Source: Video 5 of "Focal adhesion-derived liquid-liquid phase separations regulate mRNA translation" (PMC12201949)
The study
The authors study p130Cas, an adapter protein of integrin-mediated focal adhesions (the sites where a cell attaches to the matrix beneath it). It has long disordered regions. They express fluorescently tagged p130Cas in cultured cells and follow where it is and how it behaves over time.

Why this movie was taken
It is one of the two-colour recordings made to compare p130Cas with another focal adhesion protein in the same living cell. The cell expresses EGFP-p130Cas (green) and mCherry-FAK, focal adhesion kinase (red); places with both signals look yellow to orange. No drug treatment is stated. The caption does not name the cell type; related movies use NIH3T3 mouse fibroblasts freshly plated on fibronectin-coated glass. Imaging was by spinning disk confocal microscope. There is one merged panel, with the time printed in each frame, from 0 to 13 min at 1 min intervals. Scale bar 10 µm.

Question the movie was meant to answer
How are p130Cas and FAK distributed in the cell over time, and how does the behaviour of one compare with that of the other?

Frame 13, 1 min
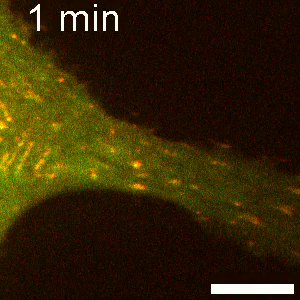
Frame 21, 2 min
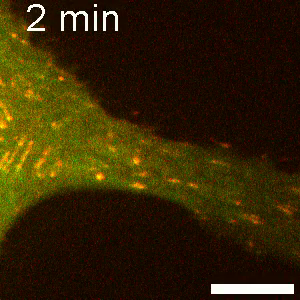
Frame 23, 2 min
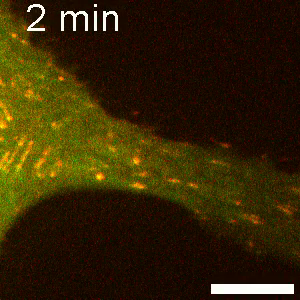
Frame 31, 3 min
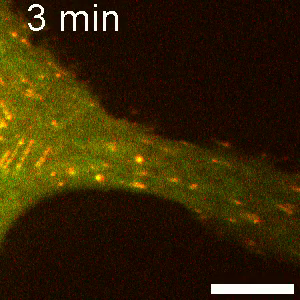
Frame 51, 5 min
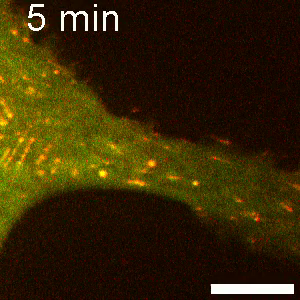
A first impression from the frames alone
A stationary FAK streak loads p130Cas one to two minutes later and becomes a compact spot. Seen: the faint streak gains FAK by 2-3 min. Its p130Cas contrast then doubles by 4 min and rises again by 5 min, while it rounds into a spot that stays put to the end. FAK grows much less and is not at the display limit. Inference: FAK may mark or prime the site, for example through Src phosphorylation of p130Cas, and p130Cas then collects through multivalent contacts, converting an adhesion into a spot-like assembly without movement.

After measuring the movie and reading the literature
Adhesion rounds up as it gains p130Cas
In one cell, one small adhesion gained the kinase FAK and, about a minute later, shrank in place into a round spot rich in p130Cas, but other adhesions with as much FAK waited different times or did not follow, and whether FAK causes the change was not tested.

Untested first: no perturbation, raw intensities or z-data exist here, so whether FAK causes p130Cas loading cannot be settled. All counts are from one cell and eight sites that I chose.

At site A the sequence described by the first reader is partly there. The streak is equally faint in both colours at 0 min. FAK contrast climbs from 22 to 91 by 3 min while p130Cas stays at 27-31; p130Cas then reaches 55 and 74 at 4 and 5 min. Over the same minutes the FAK object shortens from 4.1 by 1.6 px (2 min) to 2.0 by 1.8 px (4 min), and afterwards it moves only with the drifting cell.

Two statements need correcting. FAK is clipped from 4 min, so 'FAK grows much less' cannot be read. Much of the p130Cas doubling is concentration: the fitted peak rises 2.5-fold between 3 and 4 min but the total hardly changes; net gain is clear by 5 min. The lag is 1.0 min on clip-aware peaks, equal to the sampling interval, and not significant on summed signal.

Across sites, FAK comes before the main p130Cas rise at 4 of 8 (A, C, D, E), which is in the reader's favour, but the delay runs from about 1 to at least 12 min. Two sites (F, G) hold site A's 3 min FAK level for 9-11 min without such a p130Cas rise. Rounding accompanied the p130Cas jump at 2 of 8 (A measured; D by eye, last time point only), but site E gained p130Cas while still elongated, so rounding is no general rule. Round and elongated unsaturated objects have the same ratio.

I infer, at about 60%, an ordinary FAK-bright adhesion on which a p130Cas-FAK condensate later forms. In Videos 1 and 3, without FAK, compact p130Cas spots arise on adhesions by eye; the order cannot be tested outside Video 5.

The paper calls this movie co-emergence. Its Fig. 2F, from this cell but another droplet, plots FAK relatively ahead at 0-1 min and p130Cas level at 3 min, uncommented. It reports droplets in FAK-null cells and far lower p130Cas phosphorylation in droplets, which argues against FAK being necessary. Case et al. describe the two as joining nascent adhesions together. What remains new is small: one timed example and an uneven delay in one cell.

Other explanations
1. FAK primes the site, for example through Src phosphorylation (about 12%). For: FAK precedes the main Cas rise at 4 of 8 sites. At C, FAK peak rises 52 to 103 by 2 min with Cas 24-27, and Cas steps to 61 only at 6 min (when FAK steps again, 101 to 157); at E FAK aperture rises 2012 to 3437 by 4 min before Cas gains at 6-8 min. Against: delays are not consistent; F and G (2 of 8) hold at least about site A's 3 min FAK level (126) for 9-11 min, yet Cas stays 46-72 at F (a weak parallel rise from 31) and 24-43 at G, against 124 at A. In the paper, droplets form normally in FAK-null cells, phospho-Cas per Cas is much lower in droplets than adhesions, and Y15F decreases droplets only modestly. These argue against necessity, not against a helping role.
2. Clipping, display scaling and choice of measure create the lag (about 13%). For: FAK clips from 4 min; integrated lag not significant. Against: clip-aware peaks keep a lag, and FAK was unclipped at 2-3 min when Cas was flat.
3. A mobile droplet or z-motion lands on the streak (about 10%). For: one plane, 1 min sampling. Against: centroid moves no more than about 3.5 px per minute and no incoming spot is seen at 3-4 min. Not excluded, especially at D.
Other: about 5%. EGFP bleed-through into red would not make red lead.

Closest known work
Nearest: PMC12201949 (source, opened): same cell, co-emergence of FAK and p130Cas, Fig. 2F plots a neighbouring droplet with the same trend. Left as new: only the numbers for site A and the site-to-site spread of FAK-to-Cas delays in one cell.
PMC8791637 (Case 2022, passages read): FAK and phospho-Cas condense synergistically in vitro; it says, citing earlier work, that FAK, paxillin and p130Cas appear to assemble simultaneously in nascent adhesions. Differs: opposite expectation on order.
PMC13396368 (2026, passages read): tensin-1 condensates formed on adhesion disassembly recruit Cas strongly, FAK weakly, and lack phosphorylated forms. Differs: other scaffold, no FAK-Cas timing in passages read.
PMC5390273 (passages read): CAS anchoring and FRAP in adhesions; no assembly order in passages read.
PMC2956669: seen in search only, not opened.

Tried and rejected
Whole-image drift (explains the shift). Repeated frames (collapsed to 14 time points). EGFP bleed-through (wrong direction). A fixed FAK-to-Cas lag over sites: not consistent. Site B: aperture contaminated by bright neighbours and track lost after 8 min; only the 2 min appearance, both proteins together (FAK 11 to 104, Cas 22 to 80), was used. Distinct composition of round spots: vanishes in unsaturated objects. Rounding as a general predictor of Cas gain: dropped because site E gains Cas while elongated. Five literature searches returned no paper whose title or opening times FAK against p130Cas at single sites.

